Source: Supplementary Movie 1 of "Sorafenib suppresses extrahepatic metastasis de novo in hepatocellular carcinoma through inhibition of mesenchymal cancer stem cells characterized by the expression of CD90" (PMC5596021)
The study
The authors compare liver cancer cells carrying the surface marker EpCAM (epithelial type) with cells carrying CD90 (mesenchymal type), and test how the drug sorafenib affects each kind, in culture and in mice.

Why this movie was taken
It is part of the basic comparison of the two cell types. Huh7 cells (EpCAM+, green) and HLF cells (CD90+, red) were mixed well, dispersed evenly in one well and co-cultured for 72 h. No drug is mentioned for this movie. The colours tell the two cell lines apart; they do not report a signalling activity. The dyes used here are not stated (elsewhere in the paper Huh7 cells are labelled with the lipid dye DiO). Yellow or orange appears where green and red signals overlap in the image. Single panel, spinning-disk confocal time-lapse, 346 frames; the frame interval is not stated (about 12.5 min if the file spans the full 72 h). No clock or scale bar is visible.

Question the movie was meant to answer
When the two cell lines start out mixed in the same well, how does each one arrange itself over time?

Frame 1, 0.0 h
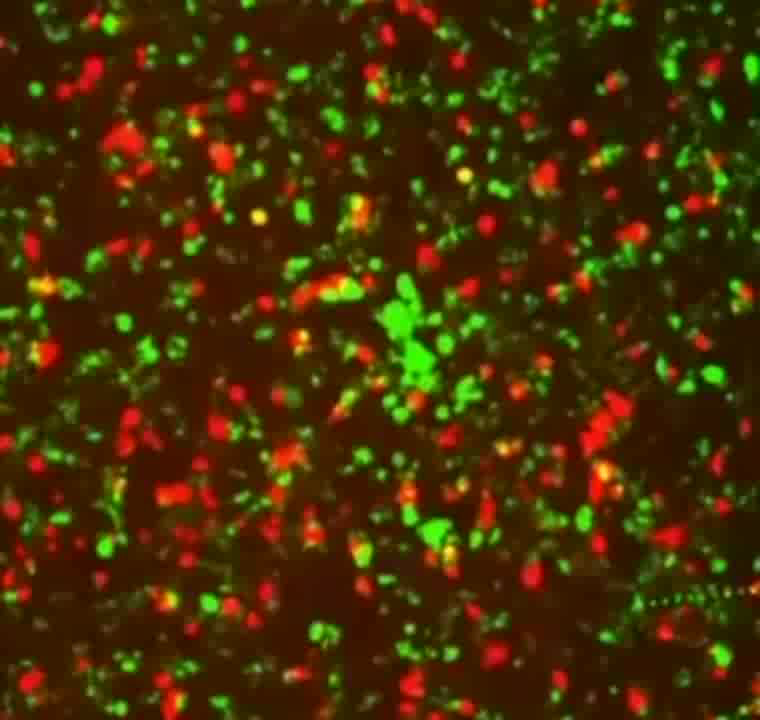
Two human liver cancer lines share this well, and the question is whether they stay mixed or sort into separate territories. Huh7 cells are epithelial and EpCAM-positive; in other work they bind one another through E-cadherin junctions and grow as cohesive islands. HLF cells are mesenchymal and CD90-positive; they are generally reported to have little E-cadherin, to spread as elongated cells and to migrate more individually. If these traits hold here, random movement and collisions should let Huh7 contacts persist and build clusters, while HLF cells move around or between them. Proliferation could also enlarge single-line patches without any sorting.

At the start the population is close to a random mixture. Both lines are scattered throughout the field, mostly as compact single cells or small groups, which suggests that many have not yet spread fully on the substrate. The mixing is not perfect: Huh7 cells already form one sizeable clump near the centre and a smaller one below it, and HLF cells form a few short clusters. These could be incompletely dissociated cells or early adhesions; one frame cannot tell. Many Huh7 and HLF cells also touch, and the overlapping signal probably reflects neighbouring or stacked cells rather than fusion.

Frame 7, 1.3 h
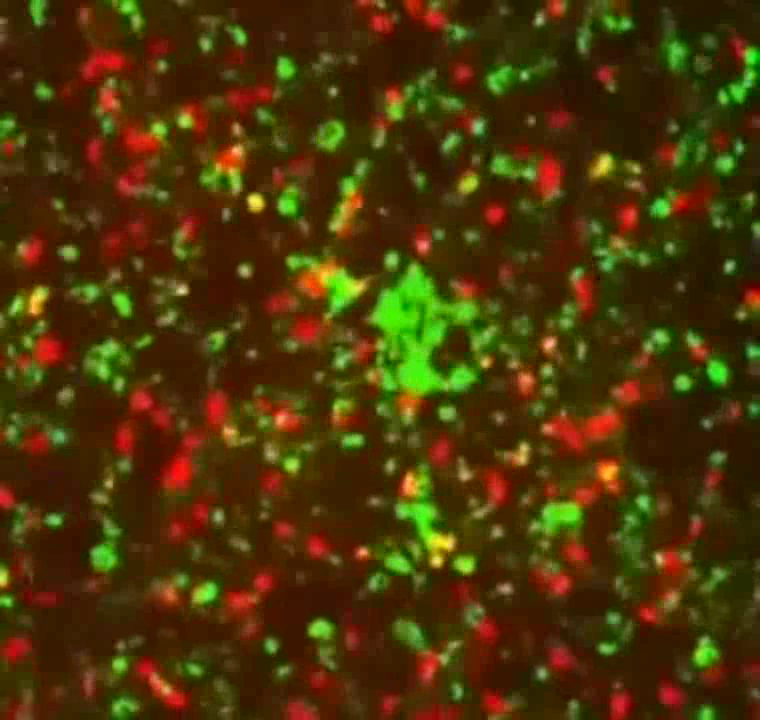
The Huh7 cells are beginning to consolidate locally, while the population as a whole stays mixed. The large central Huh7 clump has broadened and become more continuous as its cells flatten and nearby Huh7 cells join its edge. One neighbour, separate for most of the interval, connects with the clump's lower end by 1.3 h. This is too fast for division to explain much of it, so spreading and adhesion are more likely; E-cadherin contacts probably help, but no junction marker is shown.

The biggest rearrangement falls in the first step, after which change is gradual. Loosely attached cells may have shifted or settled then, although a focus change could contribute.

HLF cells remain scattered, some in short chains or clusters, with no clear exclusion from Huh7 areas. An HLF cell stays against the base of the central Huh7 clump, and the mixed group beside it also persists, so contacts between the lines are not quickly broken. Sorting is not yet established.

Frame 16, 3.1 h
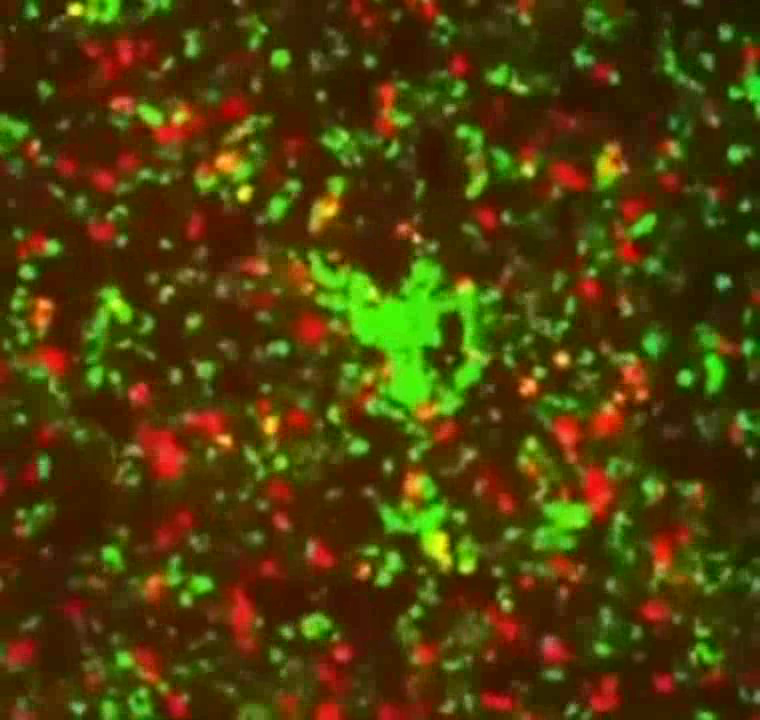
The central Huh7 island is now growing by merging with neighbouring Huh7 groups. Huh7 cells from the mixed group beside it extend toward the island, touch it at about 2.1 h, and the narrow bridge becomes a broad connection by 2.5 h. On the opposite side, smaller Huh7 clusters link into an arm that joins the island around a cell-poor gap. A contact that widens instead of breaking fits adhesion reinforced by spreading and actomyosin tension, probably through cadherins, though passive crowding of sticky cells could look similar.

The mixed group shows a first hint of sorting: as its Huh7 cells join the island, its HLF partners stay at the outer end and their overlap with Huh7 shrinks. This qualifies the earlier view that the mixed group simply persists. The HLF cell at the island's base still holds on, however, so separation is only local.

Some HLF cells also gather into a compact group away from the island, so clustering is not exclusive to Huh7, but most HLF cells remain dispersed.

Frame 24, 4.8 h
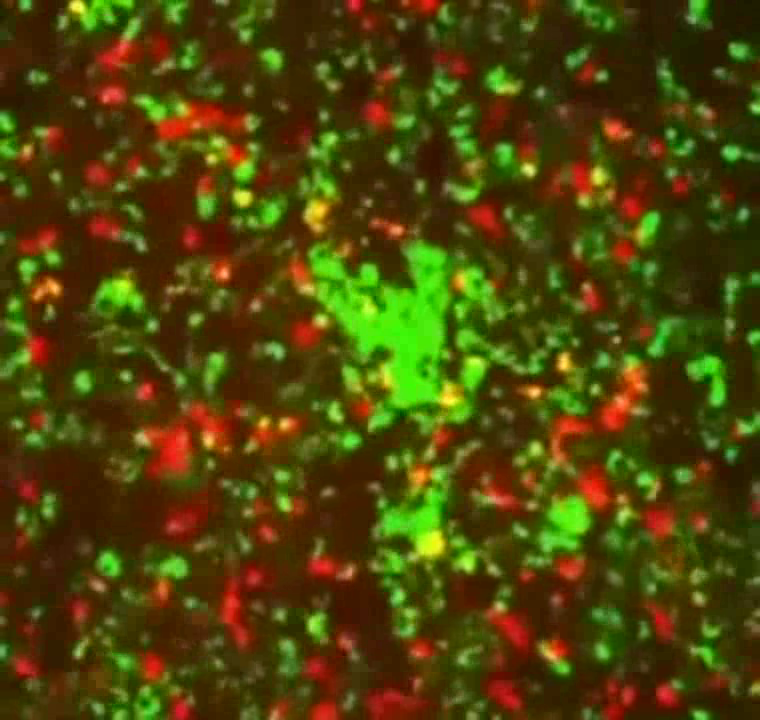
The main Huh7 island is still enlarging, by about a quarter since 3.1 h, while its weak connections are lost and its strong ones reinforced. The arm around the cell-poor gap thins by 3.3 h, fragments by about 3.8 h and leaves separate groups beside the island, so its earlier joining was not a stable merger. The mixed group's former Huh7 cells, on the opposite side, fill the notches between themselves and the island body, most clearly by 4.6 h. A stretched Huh7 chain farther out shortens into a compact cluster by about 4.0 h. Spreading between well-attached neighbours would fill the notches, while actomyosin contraction probably shortens the chain and snaps a one-cell-wide bridge; cells detaching from the substrate could also break it.

HLF cells behave differently. Near the island, one rounded, tailed HLF cell becomes a bent, elongated cell touching its HLF neighbour by 4.6 h, as expected of a spreading mesenchymal cell. HLF cells still touch the island's base and outer arm, so sorting remains partial.

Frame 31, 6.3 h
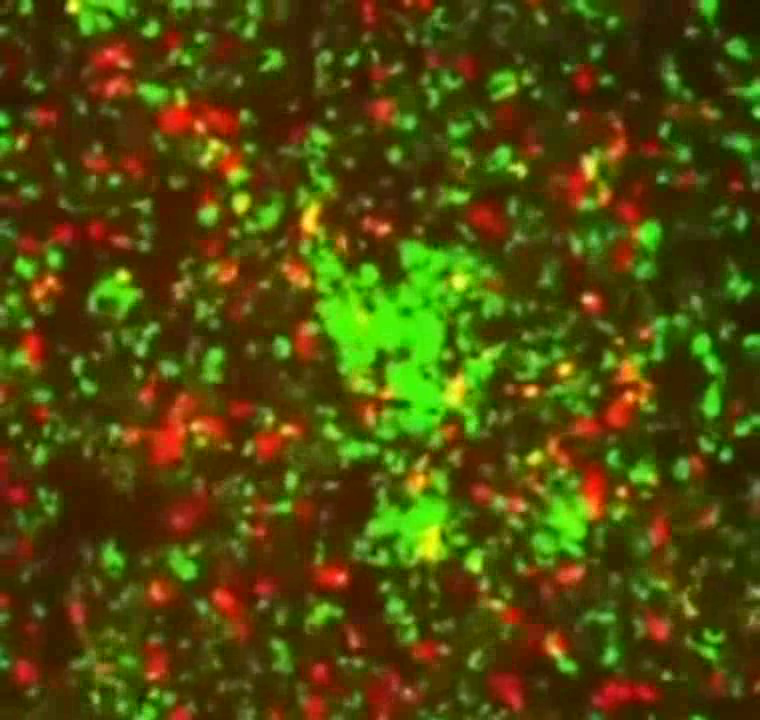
The main Huh7 island is in a fast phase of growth, gaining over a third in area since 4.8 h, by spreading and by taking in neighbours. Pieces of the broken arm come back against its upper and lower right flank from about 5.4 h, so that break was reversible. The island also fills out on its left side, and scattered Huh7 cells link into a row along its base by 6.3 h. Such speed points to capture and flattening more than division; cells pulling outward on the substrate while keeping their neighbours would explain it, probably through lamellipodia, which are not resolved here. The smaller clump below fans out in the same way from about 5.2 h into a roughly triangular sheet by 5.8 h, and the right-hand cluster loosens.

HLF cells near the base become narrower and sit in the notch between the row and the island, so Huh7 growth can partly enclose HLF cells instead of expelling them. The HLF cell on the island's left flank elongates along its edge as the gap between them narrows, perhaps guided by that border.

Cohesion has limits: a hooked Huh7 chain far to the right separates into smaller pieces by about 6 h. Sorting remains local.

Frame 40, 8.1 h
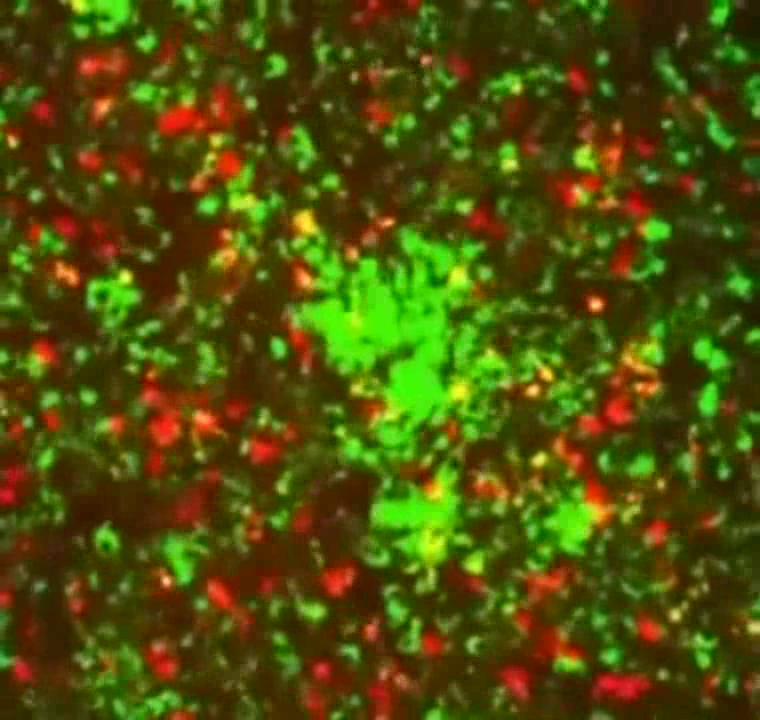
The main Huh7 island is remodelling unevenly: its free edges advance while its lower lobe tightens. On the left flank, Huh7 cells push out a pointed front from about 7.1 h that persists to 8.1 h. It closes the gap to the neighbouring HLF cell, which becomes a thin, tailed cell beneath it by 7.5 h but is not driven away. The upper edge also becomes more finger-like, consistent with protrusive edge cells still anchored to neighbours.

At the base, a gap opens around 6.9 h between the lobe and the Huh7 cells beneath it. The lobe then rounds into a dense mass, while those cells join the basal row and begin to bridge toward the lower clump. Local actomyosin contraction probably strains weaker contacts here, though cells piling up could also make the lobe look denser. The loosened right-hand cluster becomes compact again by 7.9 h, so spreading and tightening alternate locally. HLF cells remain between the Huh7 groups and along their borders; sorting is still incomplete.

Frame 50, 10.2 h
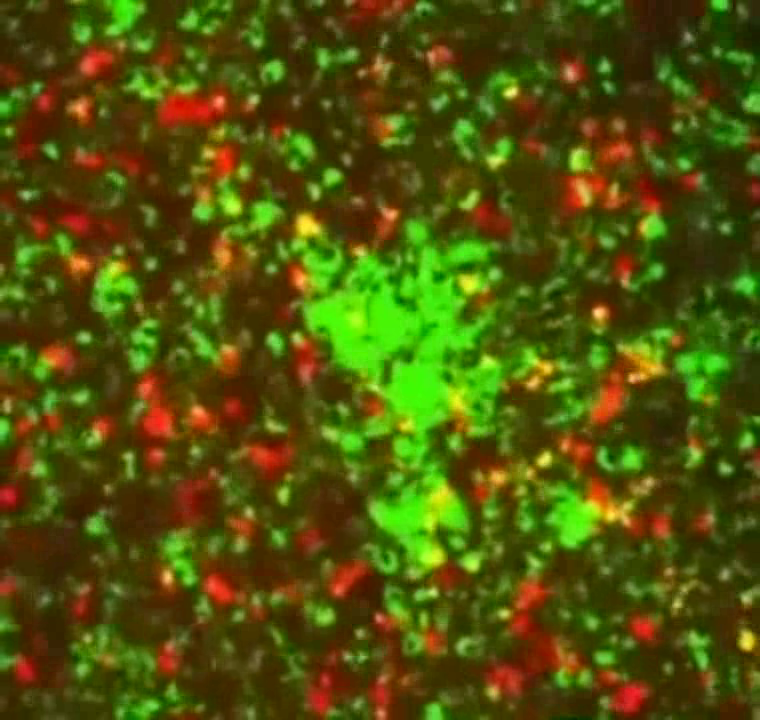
The Huh7 islands are starting to connect into larger units, while HLF cells between them stretch, align and change partners. Huh7 cells of the basal row draw into a narrow column that, by about 9.8 h, links the main island's dense lobe to the lower clump, and the HLF signal that separated row and clump fades. Those HLF cells may have been squeezed aside or covered. The lower clump also spreads a new lobe from about 9.2 h, and Huh7 cells beside the dense lobe gather into a compact group against it. Far to the right, pieces of the broken Huh7 chain come together again by 10.2 h, so that separation was reversible.

Two abutting HLF cells near the right-hand Huh7 cluster become one elongated profile by 9.6 h, more likely close alignment than fusion, and withdraw from the HLF strand below. That strand splits, yet one HLF cell stays on the Huh7 cluster. HLF contacts thus look more labile, probably reflecting weaker adhesion, but sorting remains incomplete.

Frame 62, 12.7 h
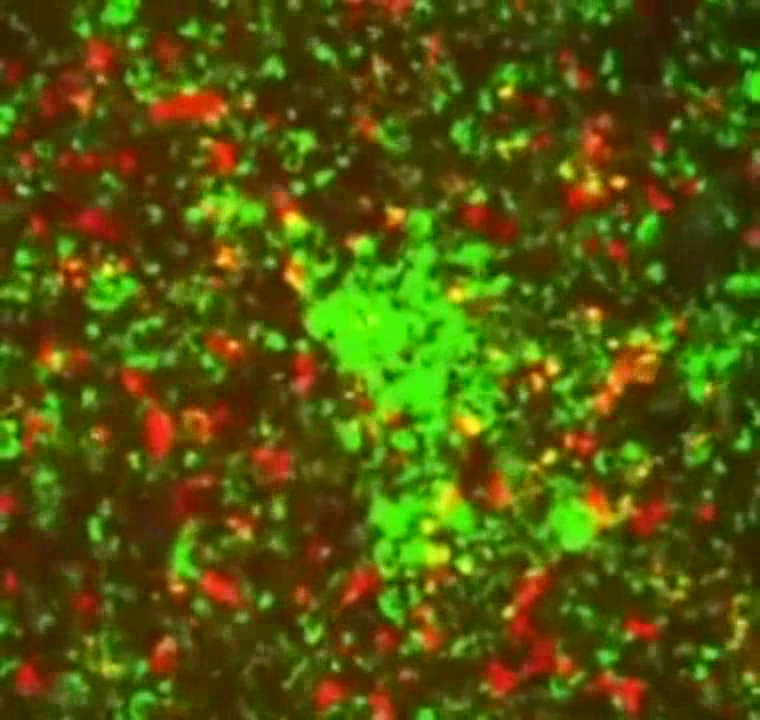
The main Huh7 island is reintegrating its dense lower lobe, which weakens any idea that the lobe was separating. The lobe is rounded and set off by a narrow neck at 10.2 h; it spreads from about 11.1 h and by 11.9 h is broadly continuous with the island body. Cells relaxing out of a compact mass while strengthening contacts with neighbours would explain this, probably through cadherin adhesion and cell spreading.

The link to the lower clump is less secure. Its column thickens near 11.1 h, then loosens into separate Huh7 cells, and the clump itself opens into smaller masses and a downward chain. HLF signal reappears beside the column from about 11.5 h, so the HLF cells there were probably covered or displaced only briefly, not expelled.

On the lobe's right flank, a strip of overlapping HLF and Huh7 signal condenses into a compact spot that stays attached. Nearby, an HLF cell becomes upright and elongated. Huh7 cohesion is strengthening locally, but HLF cells still line and enter the gaps.

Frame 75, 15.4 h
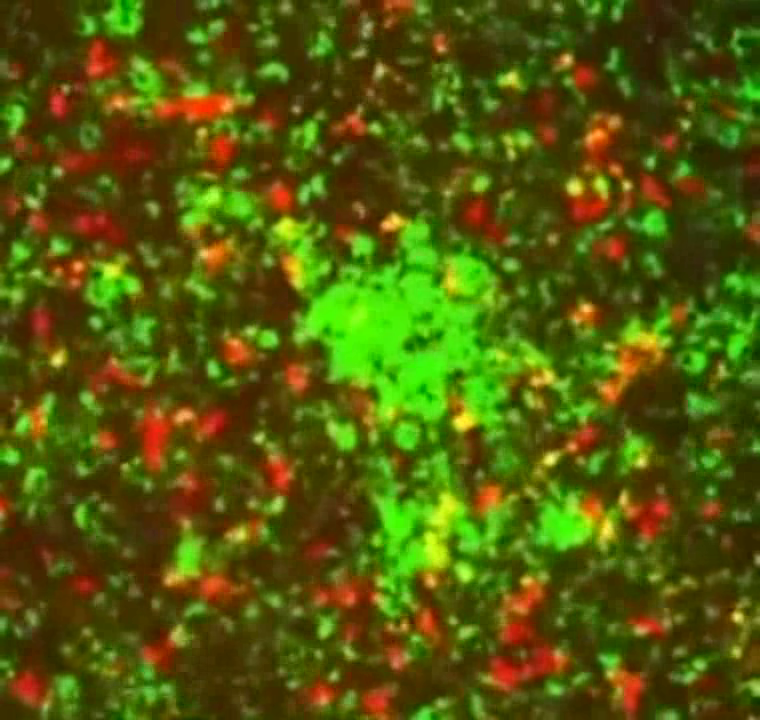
The main Huh7 island is becoming a broader, more continuous sheet, mostly by filling gaps and taking in edge cells. On its upper right, loose Huh7 cells round up into a compact group from about 14.2 h and are joined to the island by 15.0 h. An HLF-Huh7 overlap spot stays at that junction, so incorporation does not require HLF cells to be cleared first. A gap opens inside the island near 14.2 h and has largely narrowed by 15.4 h. Spreading cells probably seal such gaps by renewing contacts, though cells moving over one another could also cover them.

Below, cohesion is weaker. The column remains loose, with separate rounded Huh7 cells under the lobe, and the lower clump narrows. Its two overlap spots become one vertical strip by 14.2 h, so the lines stay closely associated there. The elongated HLF profile beside this clump gives way to smaller, scattered profiles, fitting labile HLF contacts or shape change. Huh7 consolidation is outpacing separation of the two lines.

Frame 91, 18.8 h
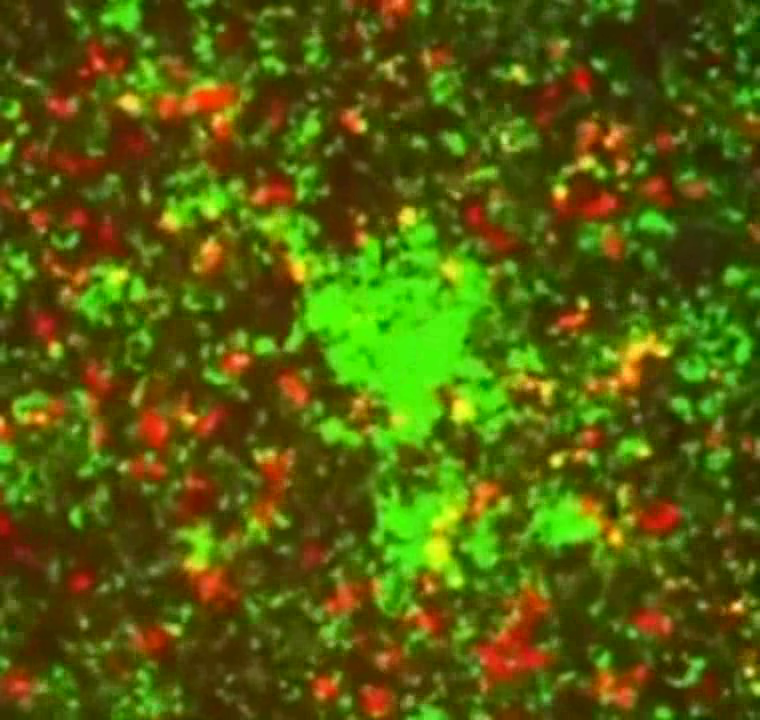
The main Huh7 island is sealing into a more coherent sheet. The gaps in its lower half close by about 17.1 h, and the lobe no longer stands apart: the body tapers smoothly into it and, by 18.8 h, takes in a rounded Huh7 cell that sat just beneath. The rounded group on its upper right also flattens into the edge. Spreading and stronger cell-cell adhesion would explain this, though stacked cells could hide gaps.

The lower clump fills in too, but only faint, narrow Huh7 links join it to the island. The right-hand cluster fans into a wedge by about 17 h, with its HLF neighbour stretched along one side, so contact between the lines still persists.

Below these clusters, a loose HLF group fills into a triangular patch by 17.1 h and keeps it. HLF cells can therefore maintain local contacts for hours, which qualifies the view that these are simply labile. Most HLF cells remain scattered, and sorting is still partial.

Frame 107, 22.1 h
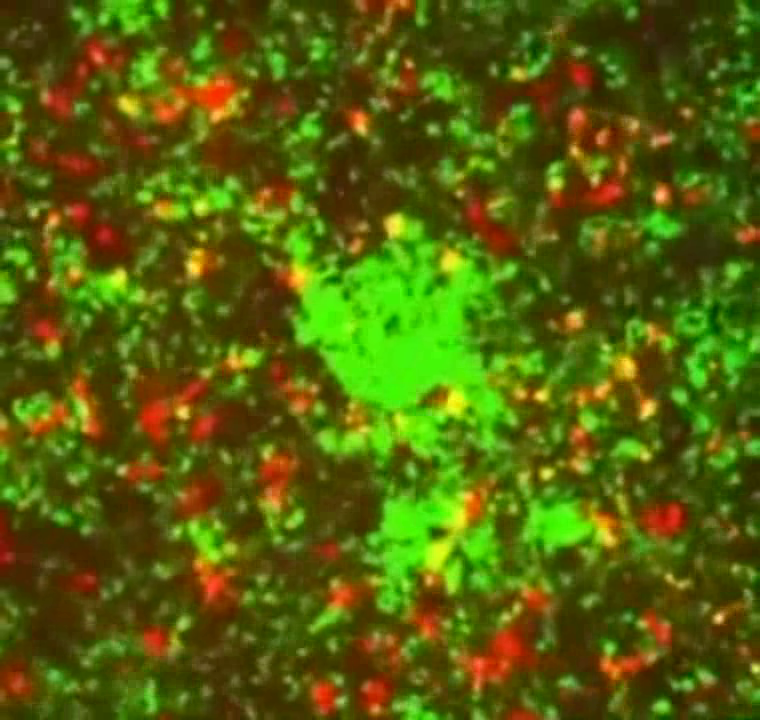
The main Huh7 island is rounding into a more compact body while its weakly held edges are withdrawn or shed. On the left flank, the thin Huh7 protrusion shortens and is largely gone by about 21 h. The lower lobe keeps its taper until about 21.5 h; by 22.1 h the island has a smooth, blunt base with only loose Huh7 cells below it. Cortical tension and strong cell-cell adhesion would favour such rounding, though lobe cells moving out of focus could look similar. The lobe's integration at 18.8 h was therefore not permanent. Small gaps also open in the upper part, so sealing is still dynamic.

At the lower right, Huh7 cells spread around a mixed HLF-Huh7 spot, nearly enclosing its HLF part by 20.5 h before the notch reopens. On the left, an HLF profile resolves into two pieces by 19.8 h, either division or separation of abutting cells, and a neighbour stretches into a thin strand. The triangular HLF patch loses its upper arm by 22.1 h, so its cohesion is limited too.

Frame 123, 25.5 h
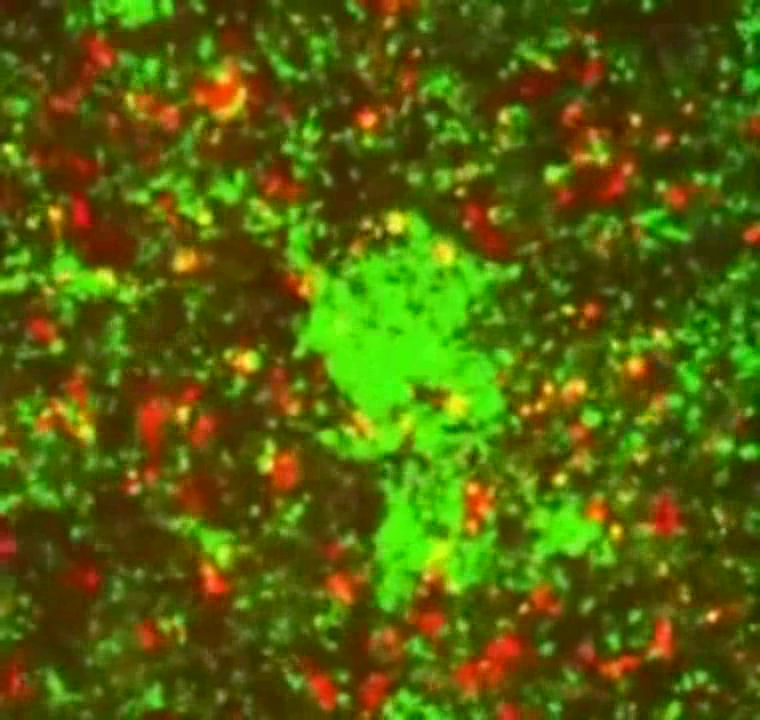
The main Huh7 island is re-engaging the cells below it, so the shedding at 22.1 h was not permanent. Its lower right flank extends as a pointed front until about 23.8 h, then draws into a broad, rounded shoulder by 24.8 h. At the base, the Huh7 row becomes broadly continuous with the island by 25.5 h. The lower clump lengthens upward, and a loose, gapped Huh7 column again links the two. Protrusion followed by contraction against reinforced cell-cell contacts would explain this; division could add cells but is not resolved.

HLF cells are again bordered rather than cleared: mixed-signal spots stay in the basal notches. On the lower clump, a smooth HLF streak becomes a beaded column by 23.8 h, perhaps from rounding, blebbing or dye in vesicles. To the right, a thin strand joining two mixed-signal bodies is lost by 24.4 h, probably a retracted or broken tail, and an isolated broad HLF cell narrows upright by 25.5 h.

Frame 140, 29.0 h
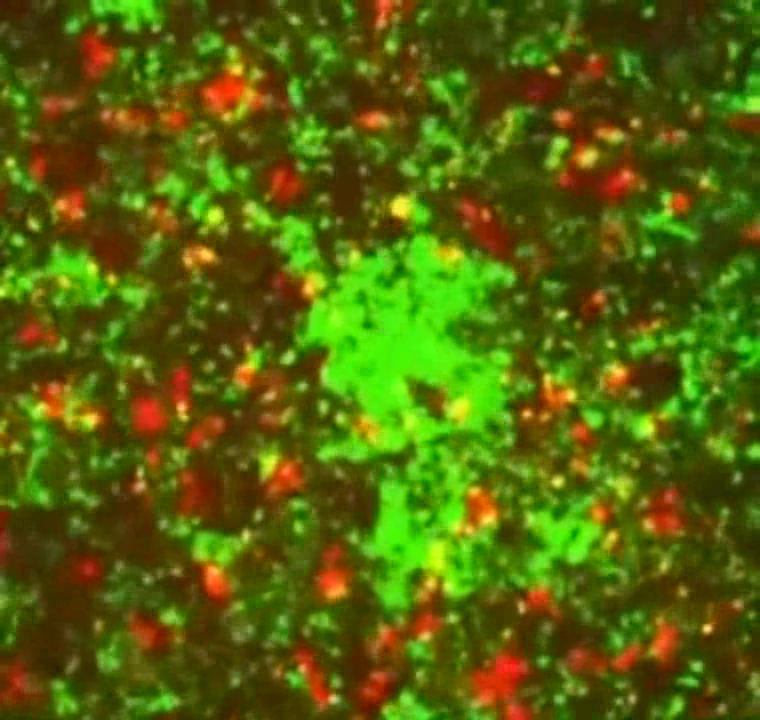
The main Huh7 island is holding together at its core but loses some area as its interior opens and its edges change shape, so the two lines exchange borders more than they separate. In its lower half, a notch beside the persistent mixed spot widens into a distinct gap by 29.0 h, and the right flank notches inward below a persistent arm. Uneven tension would pull such gaps open where contacts are weaker, though cells shifting out of the focal plane could also do so. On its upper left, a thin Huh7 strand thickens from about 27.1 h into a compact group beside the island, probably as cells contract and tighten contacts. A mixed HLF-Huh7 spot still marks the junction, though its HLF part fades, by covering, a focus change or dye loss. Along the top, a diffuse mixed spot becomes rounded by 26.7 h and shifts slightly outward by 29.0 h, still beside a Huh7 finger of the edge.

The column below stays linked but gapped, and the right-hand Huh7 cluster loosens.

Several HLF cells round up: one above the strand becomes a compact body by about 27.1 h, and a tailed cell left of the island loses its tail. Retraction between migratory steps or rounding for division could explain this, but no division is seen here.

